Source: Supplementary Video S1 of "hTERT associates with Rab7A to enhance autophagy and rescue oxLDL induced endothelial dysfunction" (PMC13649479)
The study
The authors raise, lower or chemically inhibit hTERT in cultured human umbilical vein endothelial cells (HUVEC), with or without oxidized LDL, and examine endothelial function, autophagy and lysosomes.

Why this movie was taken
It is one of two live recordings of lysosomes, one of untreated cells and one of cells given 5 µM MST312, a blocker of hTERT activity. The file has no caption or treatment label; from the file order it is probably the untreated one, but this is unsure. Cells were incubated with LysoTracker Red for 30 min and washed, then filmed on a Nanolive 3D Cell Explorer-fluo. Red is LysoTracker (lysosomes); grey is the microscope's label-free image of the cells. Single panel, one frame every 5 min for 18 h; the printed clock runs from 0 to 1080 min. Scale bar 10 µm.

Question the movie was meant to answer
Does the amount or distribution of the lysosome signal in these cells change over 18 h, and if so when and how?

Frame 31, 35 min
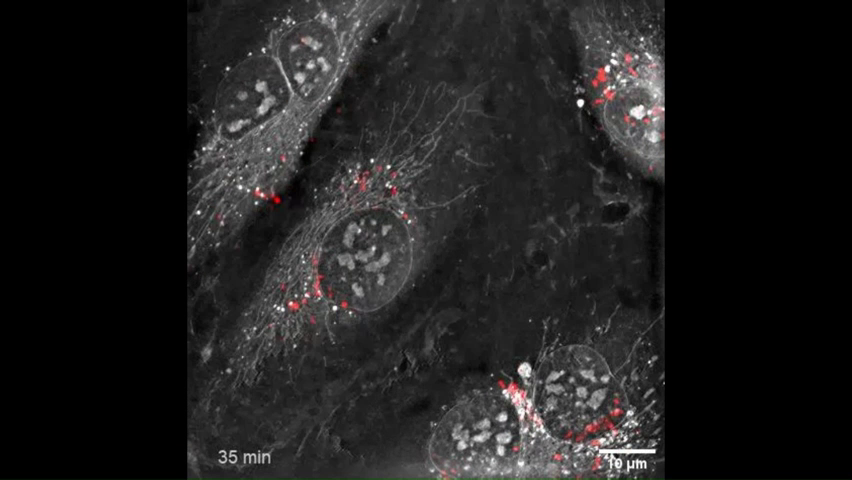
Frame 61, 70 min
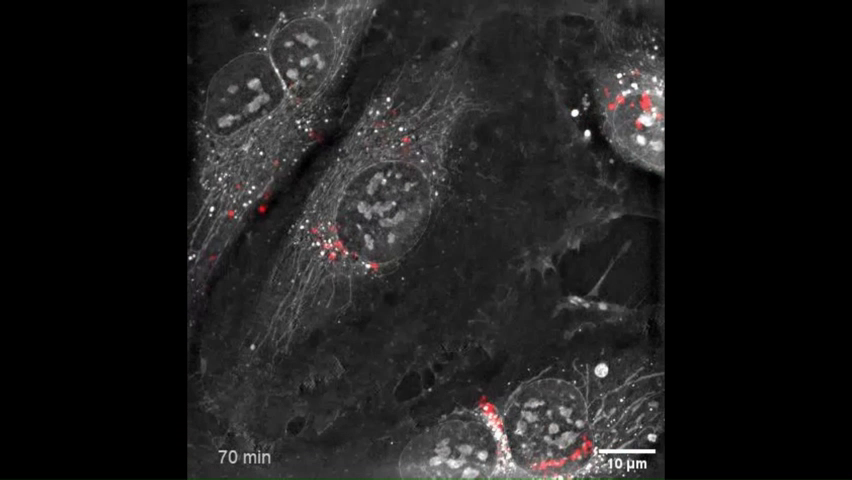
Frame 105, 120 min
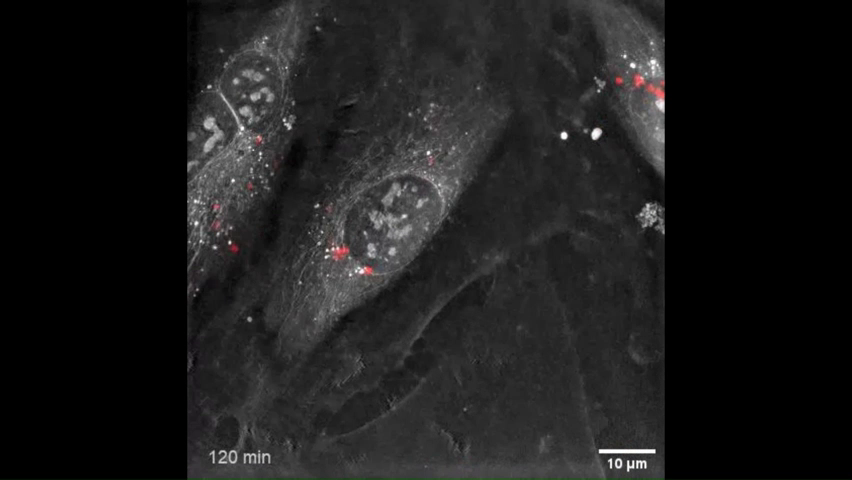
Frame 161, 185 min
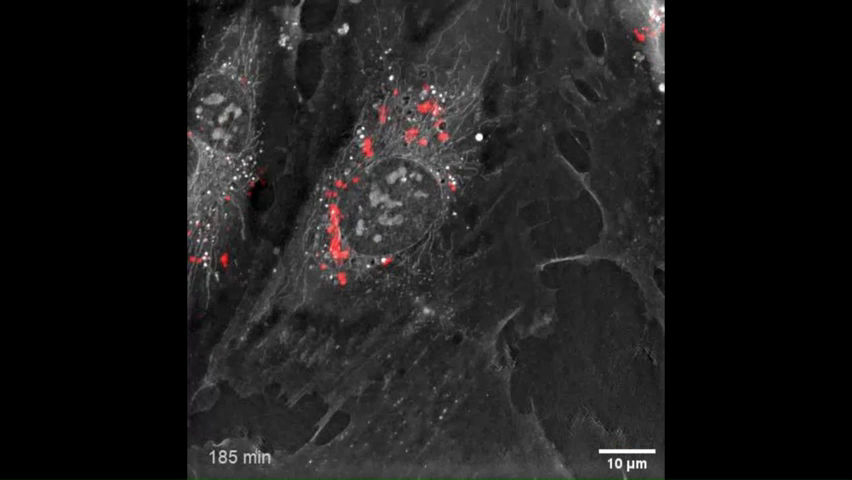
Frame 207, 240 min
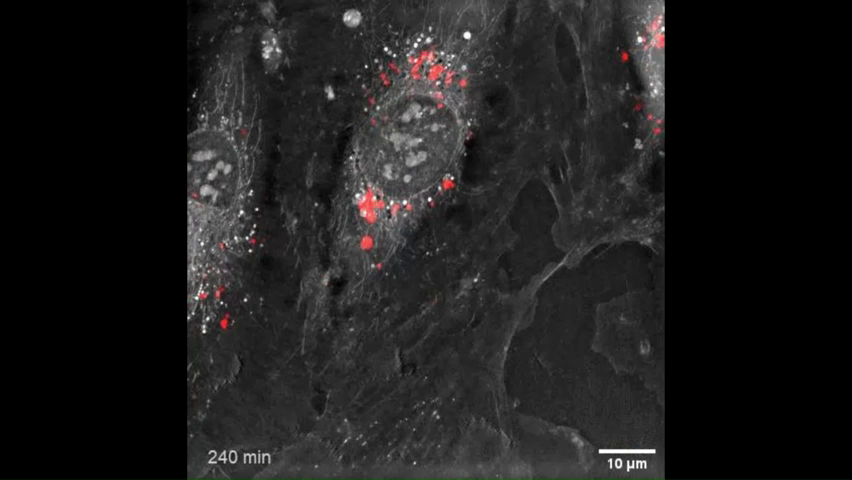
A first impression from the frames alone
One cell's acidic pool surges within about an hour, hours after the dye was washed out. Frames: the central cell goes from two small LysoTracker patches at 120 min to a continuous flank arc at 150 min, then many strong bodies on both sides of the nucleus by 185-215 min. My notes put the area increase near eightfold. The left neighbours show no comparable gain. Established: LysoTracker is a weak base trapped by acidity, so after washout a large gain needs residual dye, renewed acidification, swelling or bodies entering the detected volume. Inference: a synchronous, cell-autonomous swelling or reacidification episode starting on one side of the nucleus would not be expected from simple dye decay. The arc already appears while the nucleus looks blurred at 150 min, so better focus alone fits poorly.

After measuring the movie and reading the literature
One cell's lysosome signal jumps within an hour
In one of three cells or cell pairs followed in this film, the displayed lysosome dye signal rose about eightfold from a low point within roughly an hour, two to three hours into filming; smaller or slower rises occur in other cells, and the cause cannot be told from these movies.

The test that would settle this, raw red fluorescence summed through depth, cannot be run on a rendered movie. Nor can pH, lysosome volume or autofluorescence be measured. What follows is about displayed signal.

Endothelial cells were loaded once with LysoTracker and washed, so slow loss is expected; the same product nearly disappears by the second day in another study. One of the three cells or cell pairs that could be followed in this film departs strongly from that. Its red area falls from about 540 to about 230 px in two hours, then climbs from 236 px at 120 min to 2234 px at 185 min. The left nuclear flank rises first and the region above the nucleus follows, so the rise is not synchronous. It holds to about 225 min and then declines.

Focus does not explain the size: in 17 focus-matched pairs of time points the rise is 6.1-12.6-fold. A threefold gain would not reproduce it, and the right-hand cell has the same summed signal before and after, though it is only partly in view and reads lower during the surge. But the size is flattered by a preceding trough: against the first 20 minutes it is about fourfold. The fold also runs from 4 to 20 with threshold, because dim red is cut off.

Other cells change too. The left neighbours gain 1.9-fold, back to their start level. A bottom pair rises 2.4-fold in the first 25 minutes while fully in view. In the second movie one of two tracked cells loses its faint red, shows none from 120 to 645 min, and gains it by 850 min. So rises as such are not unique; only the speed and size of this one are, at one event.

I first suspected that cell thickening accompanied the gain. The numbers go against it: during the rise, grey signal falls as red climbs (r=-0.82).

Growing clusters and newly visible bodies both contribute. Acidic and non-acidic lysosomes are known to interconvert, so redistribution of leftover dye is plausible but untested; swelling, reacidification and entry into the detected volume remain unseparated.

The passages I read of the source paper give population averages and images at 0, 6, 12 and 18 h. Figure 4 could not be opened. Searches found no matching whole-cell surge. Observation confirmed; interpretation only partly supported.

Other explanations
1. Depth or geometry, lysosomes entering the detected volume: about 27%. Needs a raw z-sum, which cannot be run. For: sharpness correlation r=0.54 and a low-sharpness trough. Against: 8.5x at matched sharpness; summed red barely changes across the 145-150 min focus dip (77 to 73); nuclear grey falls while red rises (r=-0.82 at 100-185 min), so thickening during the rise is not supported.
2. Per-frame red scaling: about 7%. For: brightest red stays near 130-180 for 18 h; the bottom cells leave just before; left 95th percentile rises 108 to 155. Against: right 95th percentile goes 142 to 123; the ratio changes sixfold; 3x gain gives only 856 px of 2116.
3. Autofluorescence or light damage: about 8%; no unstained control. It could fit the slow late rise; a one-hour jump followed by decline fits poorly.
4. Dye or debris uptake from a neighbour: about 5%; no transfer seen.
5. An overlapping cell: about 3%; the red hugs this nucleus and moves with it.

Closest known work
Nearest, opened: PMC5026700. Same: LysoTracker-positive endolysosomes and non-acidic storage lysosomes coexist and interconvert, so the stained pool can change. Differs: organelle level, NRK, HeLa and MCF7 cells, dye added acutely. Left as new: only a description of a whole-cell displayed rise in one HUVEC hours after washout.
Opened: PMC10990177, lysosomes differ within and between cell types; a perspective, no time course. PMC7254985, the same dye product fades when pH is raised, bleaches and nearly disappears by the second day; no increase in the passages read. PMC10823512, 16 h imaging with another acidic-organelle dye. PMC12407279, opened for autofluorescence build-up, my search words found no passage.
Not opened: PMC12864862 (abstract), perinuclear lysosomes are more acidic.
Searches found no direct match; they cover titles and abstracts only.

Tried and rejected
- Link to transient cell thickening, proposed in my first version: dropped. Grey-red correlation is +0.51 over 0-370 min but -0.82 during the rise and -0.34 after 185 min; grey peaks again near 230 and 285 min while red declines.
- My first reason for setting aside the bottom pair ('moving into view') was wrong: the window was 99% in view. Its 2.4x early rise is now counted against uniqueness. S2 whole-field red also rises 1.4x in the first 30 min, so part may be early settling of dye or focus.
- Matching red to bright or dark grey bodies: weak peaks (0.1-0.2), displaced 4-11 px sideways for bright spots in S1, near zero in S2; possible channel misregistration.
- Dark-vacuole counts as a swelling readout: vary with focus (18-89), no specific rise.
- Global gain as sole cause: rejected.
- First script of the body count returned nothing, rerun.

